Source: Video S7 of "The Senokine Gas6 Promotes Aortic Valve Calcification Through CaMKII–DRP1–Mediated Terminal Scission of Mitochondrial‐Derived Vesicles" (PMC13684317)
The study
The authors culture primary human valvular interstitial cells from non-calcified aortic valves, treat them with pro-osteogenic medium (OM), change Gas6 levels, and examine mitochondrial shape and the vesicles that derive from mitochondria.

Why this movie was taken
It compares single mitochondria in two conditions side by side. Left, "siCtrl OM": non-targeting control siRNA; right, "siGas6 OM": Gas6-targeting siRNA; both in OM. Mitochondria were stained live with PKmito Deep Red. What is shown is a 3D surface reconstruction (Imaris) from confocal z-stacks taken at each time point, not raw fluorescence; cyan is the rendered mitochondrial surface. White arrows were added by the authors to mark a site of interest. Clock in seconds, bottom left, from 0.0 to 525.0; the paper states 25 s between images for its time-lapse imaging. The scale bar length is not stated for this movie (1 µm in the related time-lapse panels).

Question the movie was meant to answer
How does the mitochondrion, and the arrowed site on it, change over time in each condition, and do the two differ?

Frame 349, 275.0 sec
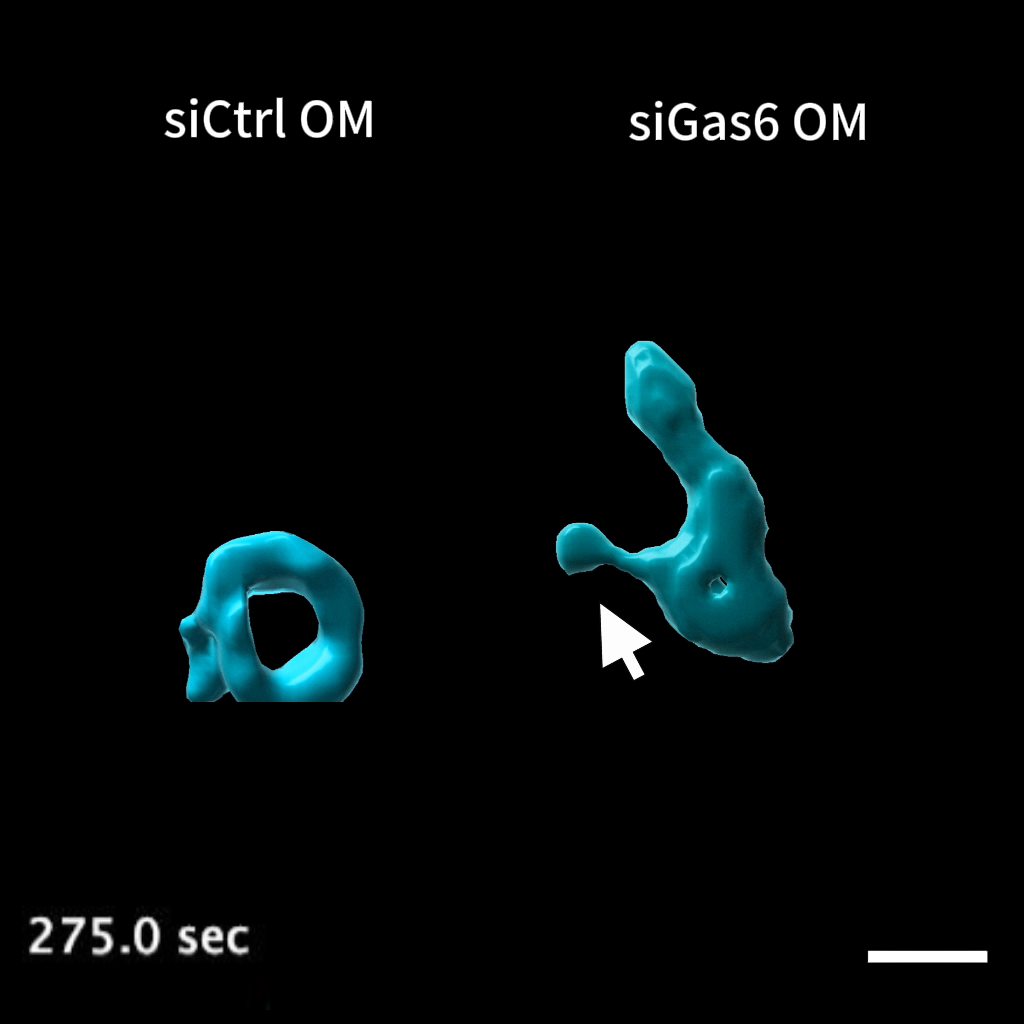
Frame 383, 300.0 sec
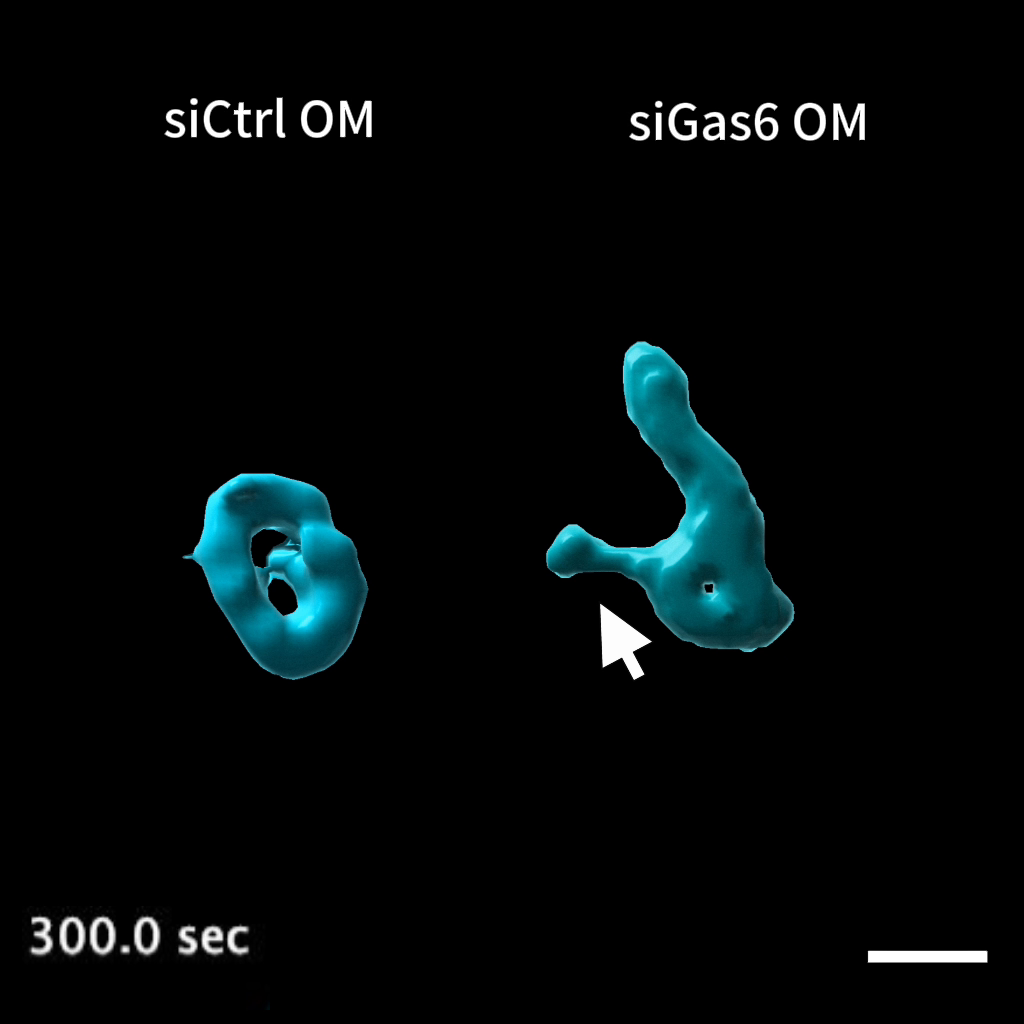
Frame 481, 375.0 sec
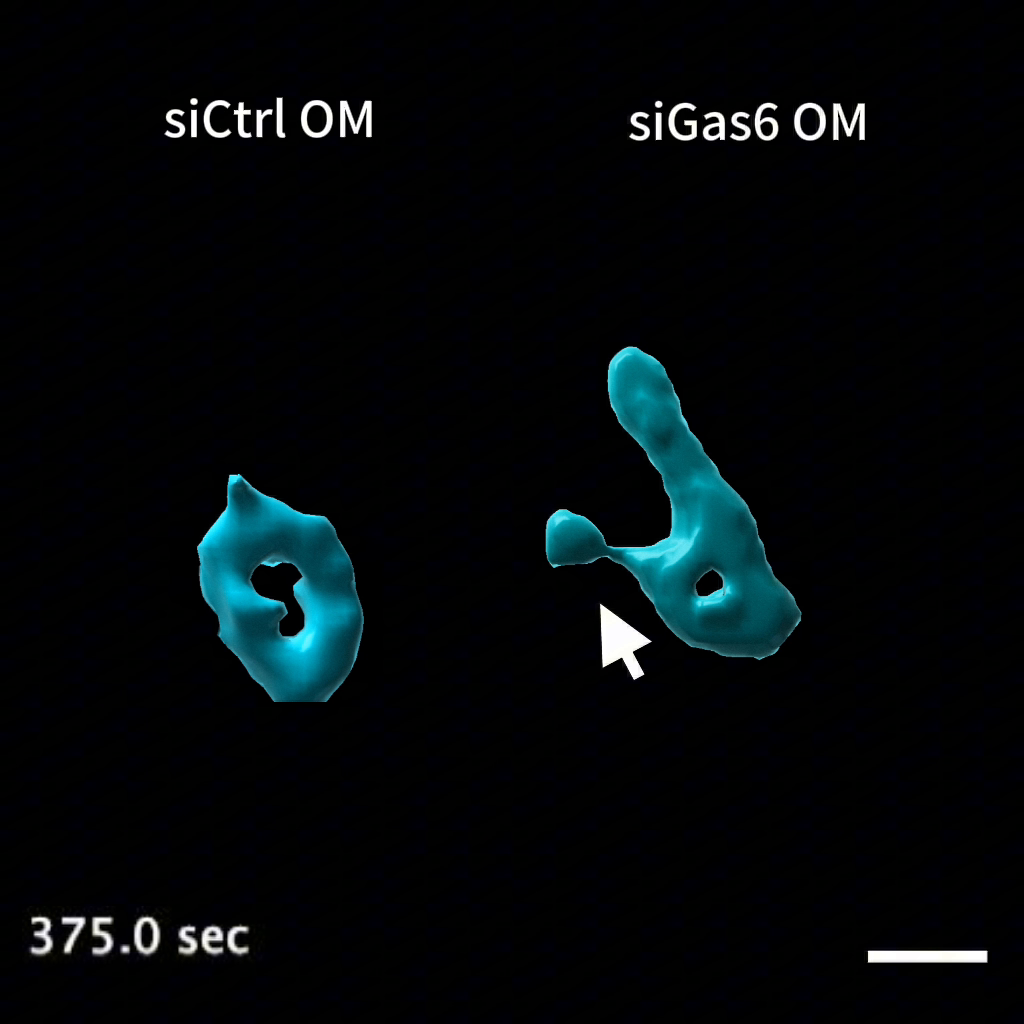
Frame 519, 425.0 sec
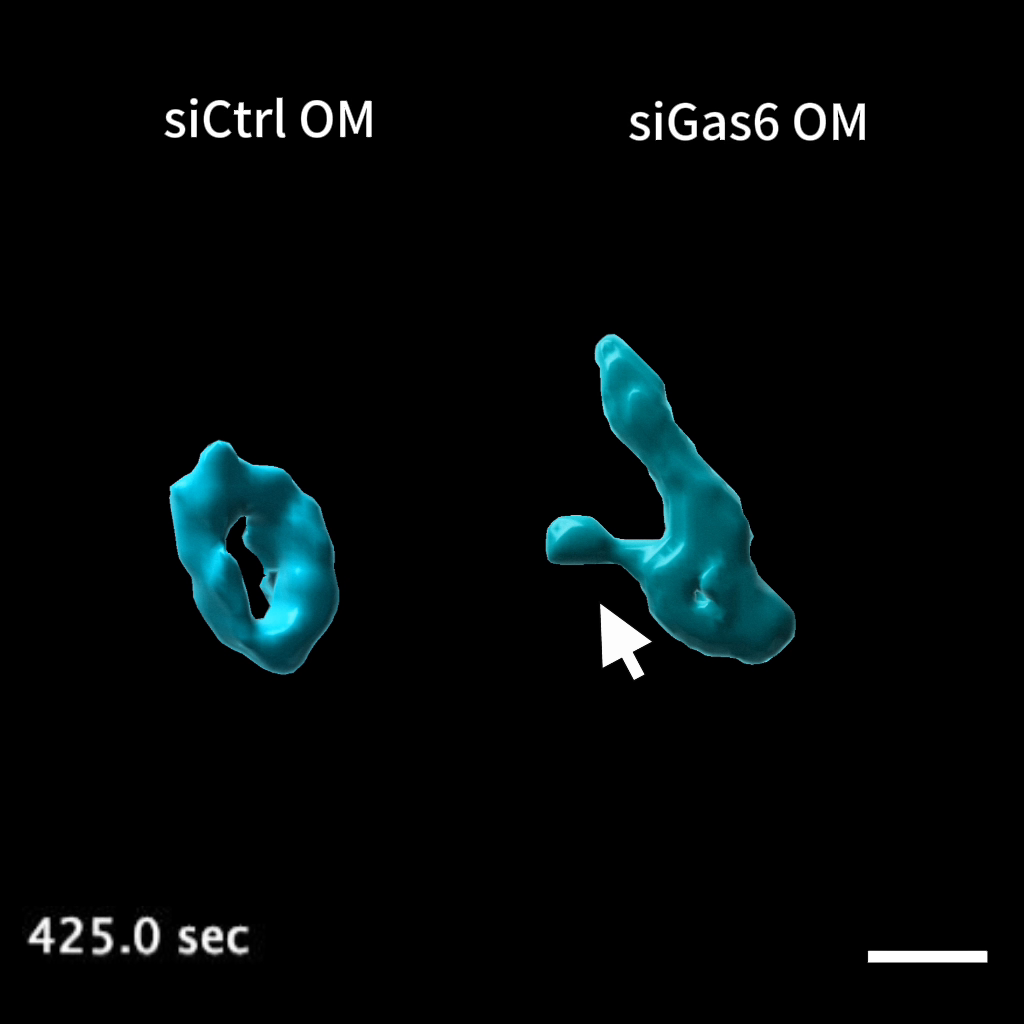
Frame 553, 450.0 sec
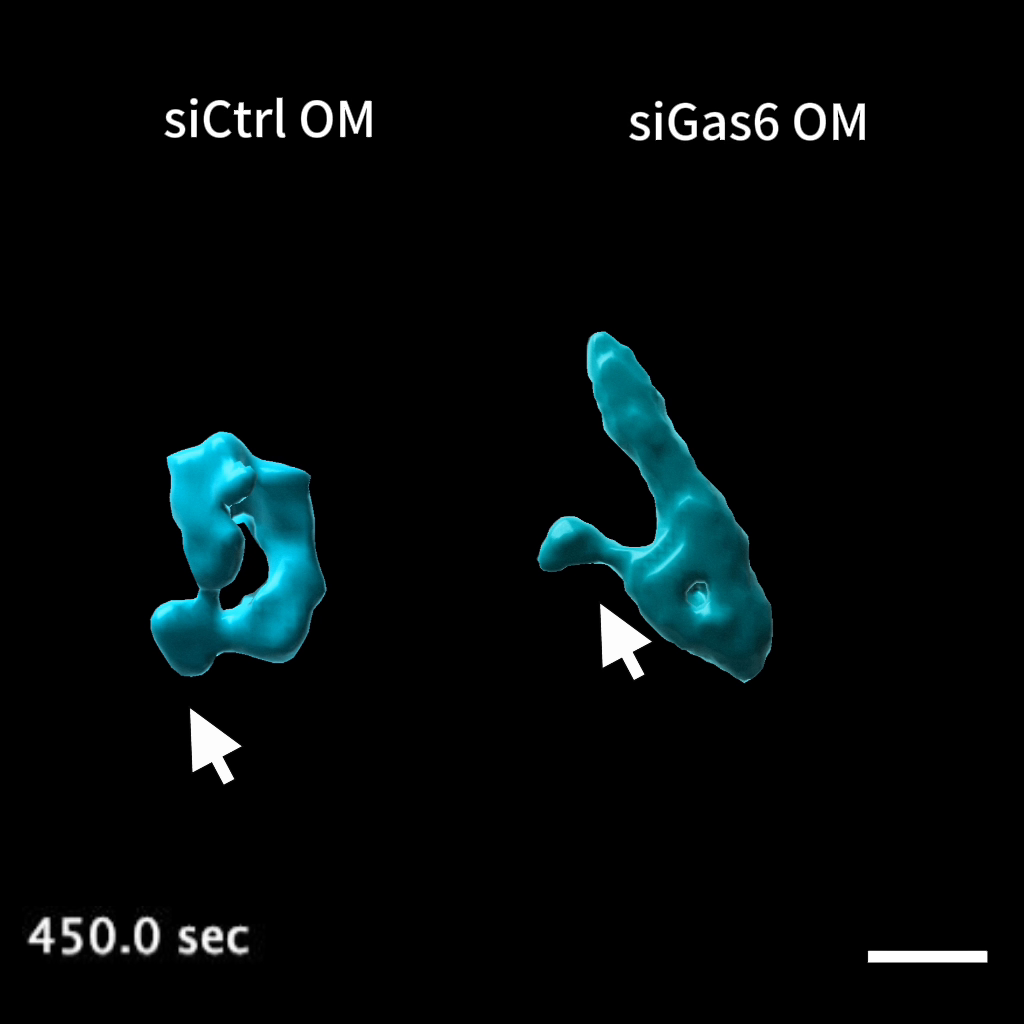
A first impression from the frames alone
Gas6-depleted knob may briefly separate although the surface shows an intact thread. Seen: at frame 429 the neck is a thread far thinner than elsewhere in the series, and by 466-481 the narrowest point lies beside the knob while the rest of the neck widens toward the body. The notes report no signal across a short gap in the matched fluorescence for one image, then a faint link. Inference: scission and rapid refusion, separation of the inner compartment inside an intact outer membrane, or a thread too dim to detect are all possible. If it did part, the conditions differ in how long a piece stays free rather than in whether it is cut, pointing to refusion control as a possible Gas6 effect.

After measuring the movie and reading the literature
Tethered mitochondrial bud shows one brief gap
In one cell lacking Gas6, the thin thread holding a mitochondrial bud vanishes from the fluorescence for one image of 24 and then returns, but the 3D surface matched to that image still shows a thread, and buds on one control and one drug-treated mitochondrion also lose and regain their link, so the gap is not evidence for a Gas6-specific effect.

What cannot be settled comes first: one dye, 25 s steps and no raw z-stacks cannot tell a cut bud from one held by a thread too thin to see. What follows is one bud on one Gas6-depleted mitochondrion, with one control and one drug-treated mitochondrion for comparison.

The thinning is real. The two named surfaces have the thinnest necks of 19 (8 and 12 pixels against 18-48), and the thread is unbroken. In the matching fluorescence the link reads 9 at 350 s, recovers to 40, reads zero across about 0.16 µm at 400 s, and returns at 20 then 53. Of the six possible alignments, one fits well (neck rho 0.90, horizontal knob position r 0.99), placing the thinnest surface on the gap image; vertical steps agree poorly (r 0.36).

So the image shows no link where the matched surface shows a thread. I think a thread below the display level or out of plane is most likely (about 60%). Against this, the dimming is not steady and the knob brightens at the gap, which a freed, rounded knob could also do. Scission with refusion (about 20%) and parting of the inner compartment alone (about 15%) remain open. A smoothed surface cannot exclude them.

A Gas6 effect on refusion is neither shown nor excluded. The control vesicle is free at 75 and 100 s but linked at 125 s, as brightly as before (116 versus 102). By 150 s it is no longer beside the ring; where it went is unknown. Under the DRP1 inhibitor both buds of one mitochondrion lose and regain their link. That makes 4 buds on 3 mitochondria, in 3 of 5 movies opened. S8 was not scored, and one bud there looks free late on. In favour of a difference, the control vesicle is free for two images against one and then leaves view, while the depleted knob stays. Relinking may be mere overlap of touching objects.

In the side-by-side movie the control's 100 s surface fills two slots and the linked 125 s state is absent, so that movie alone gives a cleaner contrast than the fluorescence.

The passages read report tethering versus release, with no gap or relinking; figure images could not be opened. Fission followed by fusion within tens of seconds is known for whole mitochondria (PMC3359327), and tubules that disconnect or retract are known too (PMC10998583). What is left is a small new instance. The paper's bulk vesicle counts are untouched.

A decisive test would image outer membrane and matrix together at about 1 s, with photoactivated dye in the knob, in control and depleted cells.

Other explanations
1. True scission and refusion within 50 s (about 20%). For: zero signal, rounded and brighter knob, blunt stump; buds in S5 and S9 part further and relink. Against: continuous surface in the matched time point; relinking in this dye may be overlap of touching objects.
2. Inner compartment parts inside a continuous outer membrane (about 15%). For: inner-compartment constriction is described (PMC5472732, abstract only) and drawn-out tubules can exclude matrix (PMC10998583). Against: no outer-membrane label in the live movies; the dye's compartment was not established.
3. Pure rendering or splice error (about 5%). Against: S6 and S7 neck measures agree (rho 0.90) and all successive S6 images differ.
4. Gas6 controls refusion. Neither shown nor excluded. Against: the control vesicle with neck 1 and 0 at 75 and 100 s is linked at 125 s (116, versus 102 at 50 s). The S9 right bud under Mdivi-1 reads 0 at 25 and 50 s, linked at 75-100, 0 at 125-175, linked at 200-275, 0 at 350-425, linked at 450-475 s; the left bud reads 0 at 75-100 s, then 69 (views). For: the control vesicle is free for 2 images against 1 in siGas6, and is no longer beside the ring at 150 s while the siGas6 knob stays to the end. That is one organelle each.

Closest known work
Nearest opened: PMC3359327. In HeLa and MEF cells fission followed by fusion (example: 45 s then 60 s) was the most frequent paired pattern (0.41 in HeLa). Same: parting and rejoining within tens of seconds. Differs: whole mitochondria, no buds, no Gas6. PMC10998583 (opened): thin tubules from a mitochondrial body disconnect or retract, and can exclude matrix before yielding MDVs; similar geometry, no one-image gap then relink in the passages read. PMC13684317 (source, opened): same event, reported as persistent tethering. PMC5472732 (abstract only): repetitive inner-compartment constriction in neurons. The Gas6 with DRP1/mitofusin search returned no Gas6 paper.
Left as new: only that apparent parting and relinking is seen for MDV-like buds on three mitochondria in valve cells; whether membranes part is untested.

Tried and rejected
Reading S7 by its own clock: rejected, the right side registers to S6 with a 100 s offset and stretched pace. Repeated images as the cause of the gap: rejected, successive S6 and S5 images differ. Whole knob out of focus: unlikely, it brightens at the gap; the neck alone could leave the plane.
Using the surface as proof of continuity: rejected, surfaces can bridge gaps. I also withdraw as evidence the comparison with the control's second vesicle. By eye its surface is parted by a narrow gap at frame 589 where the matching S5 450 s link reads 22, but my mask counts that surface as one object at frame 603; the mask closes gaps of a few pixels, and the two were not reconciled.
S9 right bud at 300 s reads 0 but was not viewed, so it is not used. S8 was not scored. The first matching script returned no output; checks replace it.

